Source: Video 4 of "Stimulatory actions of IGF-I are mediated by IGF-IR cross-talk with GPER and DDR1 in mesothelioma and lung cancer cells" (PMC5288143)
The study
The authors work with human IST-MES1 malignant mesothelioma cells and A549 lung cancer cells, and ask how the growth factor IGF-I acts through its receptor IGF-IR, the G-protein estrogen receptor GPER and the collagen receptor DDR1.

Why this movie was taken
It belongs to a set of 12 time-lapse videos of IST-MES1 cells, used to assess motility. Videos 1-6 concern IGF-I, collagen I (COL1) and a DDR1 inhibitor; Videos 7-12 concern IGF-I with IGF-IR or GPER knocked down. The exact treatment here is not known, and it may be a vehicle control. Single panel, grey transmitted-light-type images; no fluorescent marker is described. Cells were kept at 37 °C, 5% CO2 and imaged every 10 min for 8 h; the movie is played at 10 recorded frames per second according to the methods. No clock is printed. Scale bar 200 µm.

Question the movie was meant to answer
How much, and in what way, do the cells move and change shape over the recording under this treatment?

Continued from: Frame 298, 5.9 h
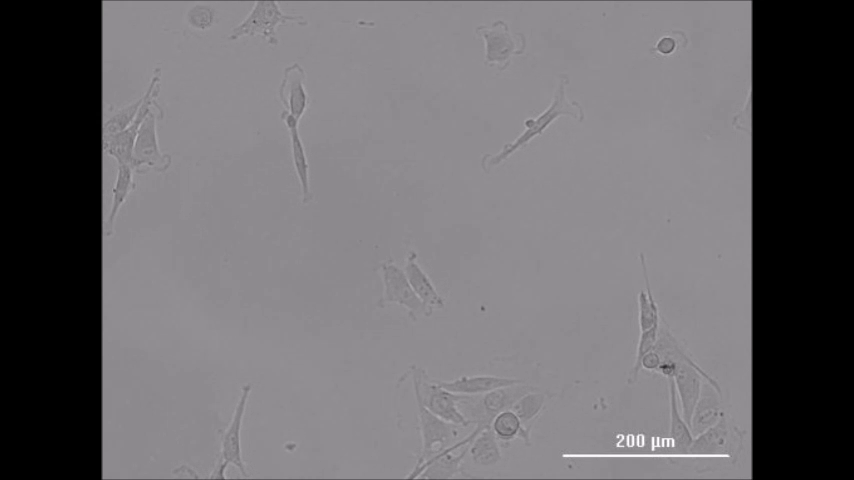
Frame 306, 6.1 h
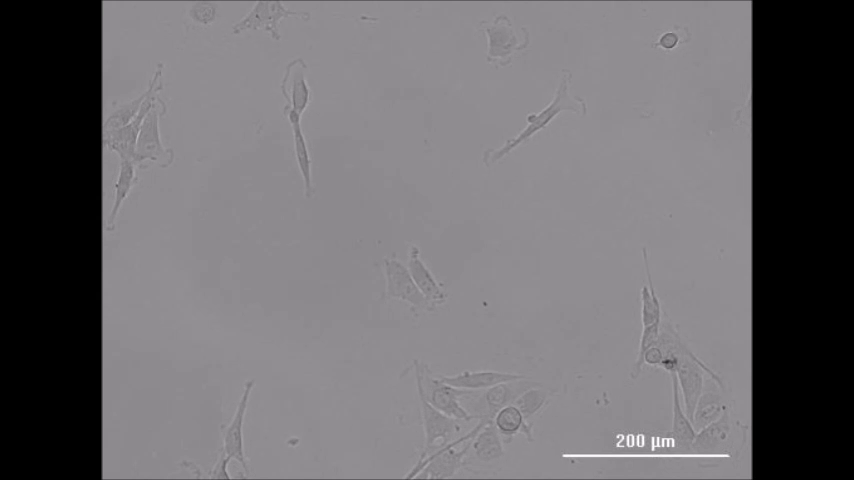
The attached cells stay put over these roughly 10 min. Debris, spindle cells and both lower groups shift together by only about 6-7 µm, which is stage movement, and the fine process above the right-hand group keeps its length. Adhesions are therefore probably holding against contraction, with no measurable net crawling.

In the central pair, small dots and lobes are visible again at the lower tip of the narrower cell, which had looked smoother at 5.9 h. The tip probably keeps making and losing short protrusions, so the earlier tidying should not be read as lasting withdrawal, although a change this small could also reflect focus.

The small isolated cell near the upper right keeps a compact body with a thin veil on one side; the veil's arc is patchier than at 5.9 h, but its retraction is not established. The broad flat cell keeps its new lamellae on several sides. The dark clump beside the right-hand group stays on its rounded body, and the sphere on the lower cluster still shows no furrow or respreading.

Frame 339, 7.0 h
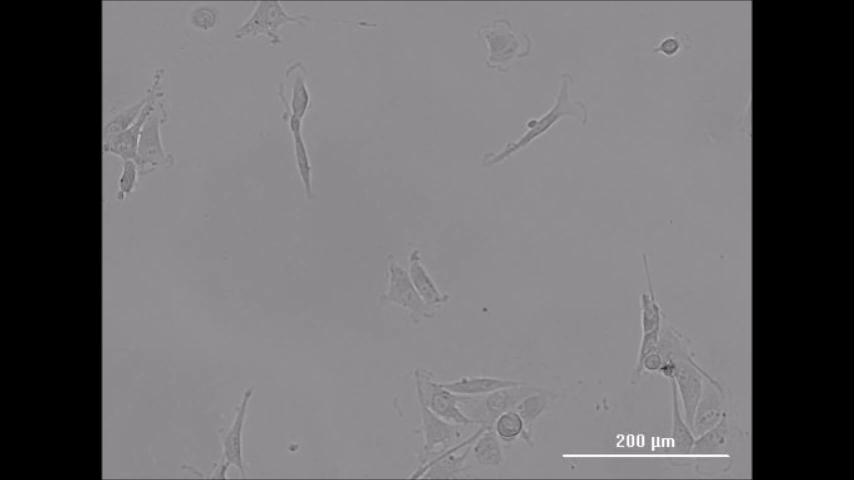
One cell in the left-hand group abruptly lets go at its outer end. Its tapered lower process holds nearly full length through 6.8 h. By 7.0 h it has pulled back roughly 40 µm beyond the shared stage drift, leaving a compact body with a short, knobbly stump. A hold followed by a loss within about 10 min fits failure of the tip adhesions, with stored actomyosin and membrane tension recoiling the process, as in the earlier snap-back beside the oval cell. The body follows: a dark granule on it moves about 16 µm toward the group in the same step. No matching advance appears at the group's other edge, so the cell is pulled in toward its neighbours rather than the group moving on.

The same group's upper process gains bead-like lobes by 6.8-7.0 h, probably membrane bunching or blebbing as it contracts, though its tip still holds. The small isolated cell near the upper right keeps a clear veil through 6.8 h; only a faint arc remains at 7.0 h, so partial retraction is likely.

The spindle near the upper right, which had already lengthened, keeps a small fan at each end. The other spindle cells stay anchored, and the lower-cluster sphere still neither divides nor respreads.

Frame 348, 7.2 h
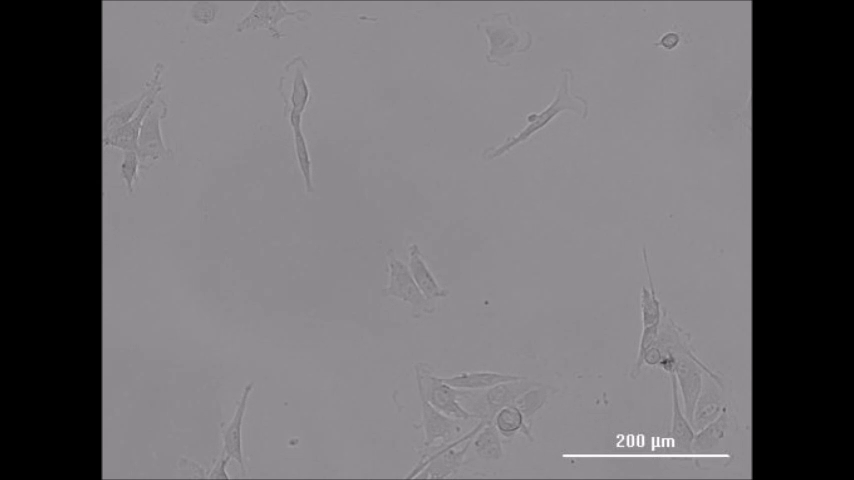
The released cell in the left-hand group is still being drawn in. Its body moves about another 10 µm toward the group between 7.0 and 7.2 h, on top of the larger jump at release, and the stump now lies in line with the tapering body. Residual actomyosin contraction, or pull from the neighbours it still touches, would do this, while cortical tension straightens the freed stump. The group's upper process still holds and its other edge does not advance, so one cell has been hauled toward the group without the group migrating.

The small isolated cell near the upper right has only faint patches of its veil left, and a short spike on the other side. That makes veil retraction more likely, but softer focus could hide a thin sheet.

The other spindle cells, including the one with the fine process above the right-hand group, move only with the debris. The lower-cluster sphere shows no furrow or respreading, and the round cell beside the right-hand group remains intact.

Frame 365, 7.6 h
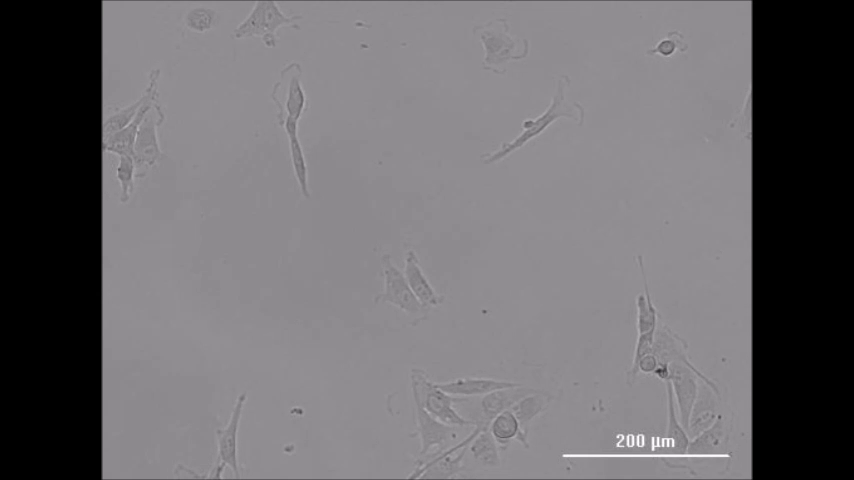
The small isolated cell near the upper right rebuilds its veil. At 7.2-7.4 h only two faint patches mark where the sheet had been; by 7.6 h they have joined into a curved sheet on the same side, while the round body and the spike on its other side persist. Branched-actin assembly could push out such a lamella within about 10 min, so the cell is probably alive and cycling its edge. The body shows no clear travel.

The freed stump in the left-hand group begins to regrow: it changes from a fine point at 7.2 h to a longer, blunter end by 7.6 h, a few µm farther out, while the body behind it creeps about 4 µm farther toward the group. The cell is probably starting to re-attach. In the right-hand group the fine process still holds, and the dark clump turns slightly against the intact round cell, as loosely held debris might. The sphere on the lower cluster stays undivided. These cells otherwise shift with the debris. A lumpy body new at 7.6 h near the lower-left spindle cell is probably floating.

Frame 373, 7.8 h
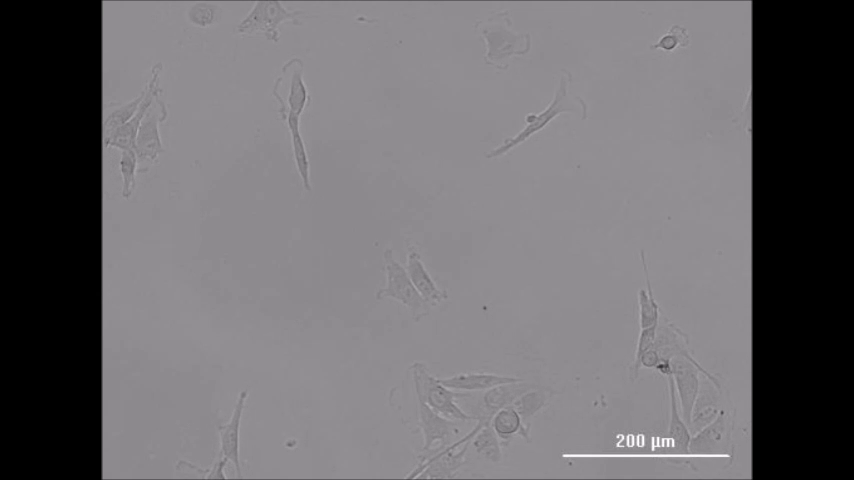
The small isolated cell near the upper right keeps its thin veil beside a compact body, with the opposite spike still attached. The sheet becomes fuller and stays in a second view, so it is a real lamella rather than a momentary contrast change. Branched actin probably supports it, but the body does not clearly advance into it.

The freed stump in the left-hand group keeps its blunt, re-extended end, and the body behind it shifts by only about 2 µm, so the recoil is nearly spent. The other attached cells show only the shared stage shift of roughly 5-7 µm, and the fine process above the right-hand group still holds. The lumpy body near the lower-left spindle cell is gone without fragments or a track, supporting a loose, floating cell. The dark clump moves slightly against the intact round cell beside it.

The lower-cluster sphere has neither divided nor respread after nearly 8 h, so poor adhesion or arrest remains likelier than normal mitosis. Overall, these cells, on collagen I with DDR1 inhibited, reshape and retract far more than they travel.

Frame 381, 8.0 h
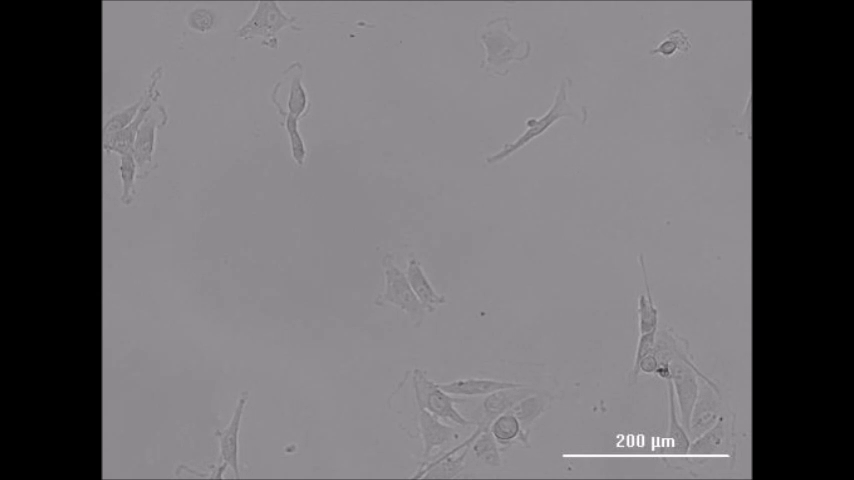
The two-bodied spindle cell or pair near the upper left loses its outer hold. Its lower body ends in a long, tapered tail at 7.8 h, but by 8.0 h the tail has pulled in by roughly 35 µm beyond the shared stage drift, leaving a shorter, blunter, bent body. Failed tip adhesions, with actomyosin and membrane tension recoiling the process, would fit, as in the earlier snap-backs. The upper body keeps its waist and the thin lamella on the opposite side but does not clearly advance, so this could be the tail-release step of crawling or simply retraction.

The small isolated cell near the upper right keeps its veil, now more lobed and textured, which fits ruffling or blebbing. The fine process above the right-hand group still holds, and the lower-cluster sphere ends undivided and unspread.

Over the recording, the attached cells mostly remodel and release processes with little net travel. That fits weak collagen-driven motility when DDR1 is inhibited, but this field alone cannot show that the inhibitor is the cause.

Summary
Attached IST-MES1 cells, with collagen I and a DDR1 inhibitor according to the movie's title, push out actin-based protrusions, hold them with adhesions and load them with actomyosin tension. They crawl only if the body follows, and it rarely did. The broad flat cell released its tail by 2.1 h, moved about 13 µm toward its lamella by 3.8 h, lost that lamella by 4.2 h and respread on several sides from 4.5 h. A long process was reeled toward the oval cell, mainly from 2.1 to 4.2 h, then collapsed against it by 4.5 h; its remnant slid into the junction with the spindle cell beneath. In the left-hand group a tail recoiled by 7.0 h and its body was drawn in by roughly 30 µm by 7.8 h; the cell beneath the oval cell recoiled by 8.0 h. The lower-left cell's fan grew from 2.1 h and was lost by 5.5 h. The fine process of the right-hand group held throughout. The sphere on the lower cluster twice swelled a lobe, at 0.9 and 4.2 h, but never divided. The views at 3.0 and 3.2 h repeat those at 2.6 and 2.8 h, so nothing happens between them.

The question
Compared with fixed debris, most attached bodies end within about 15-20 µm of where they began (0.0 versus 8.0 h), with a tracking error of a few µm; the recoiled left-hand cell is the clear exception. Change is mainly in shape: the upper-right spindle stretches by about 14 µm at each end, tethers shorten, and tails recoil abruptly by about 35-50 µm. In the paper's COL1 movie without inhibitor, cells instead rearrange widely and gather into compact clusters, and the vehicle field also ends less like its start than this one. That fits DDR1 helping collagen I drive motility, but each is a single field, the COL1 culture is denser and the sampling differs. A speed is unsafe: 37 distinct images taken 10 min apart would span about 6 h, not 8 h. No IGF-I is named, so this movie says nothing about IGF-I.

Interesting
1. The oval cell is compact at 2.1 h but elongated at 6.1 and 8.0 h, and a sheet appears along the flank where the tether had pulled, in the first view after it collapses. Releasing tension may free membrane and actin for protrusion. The shape change is clear; the cause is uncertain, since some lamella preceded the collapse. Cutting a tether by laser while imaging actin and membrane tension would test it.

2. The lower-cluster sphere remains rounded throughout, with two transient lobes. Mitotic arrest, poor adhesion with large blebs, or a dying cell are possible. I am confident of the rounding, not of its cause. Labelled histone, a viability dye and a caspase reporter would separate them.

3. Processes hold for hours, then recoil within one or a few frames, suggesting that adhesion turnover, rather than protrusion, limits movement when DDR1 is blocked. In other cells DDR1b works with integrin β1, talin and Rac1 to speed migration [PMC8928223]. My confidence is moderate. Imaging paxillin and myosin at shorter intervals on collagen I, with and without the inhibitor at equal cell density, would test this.

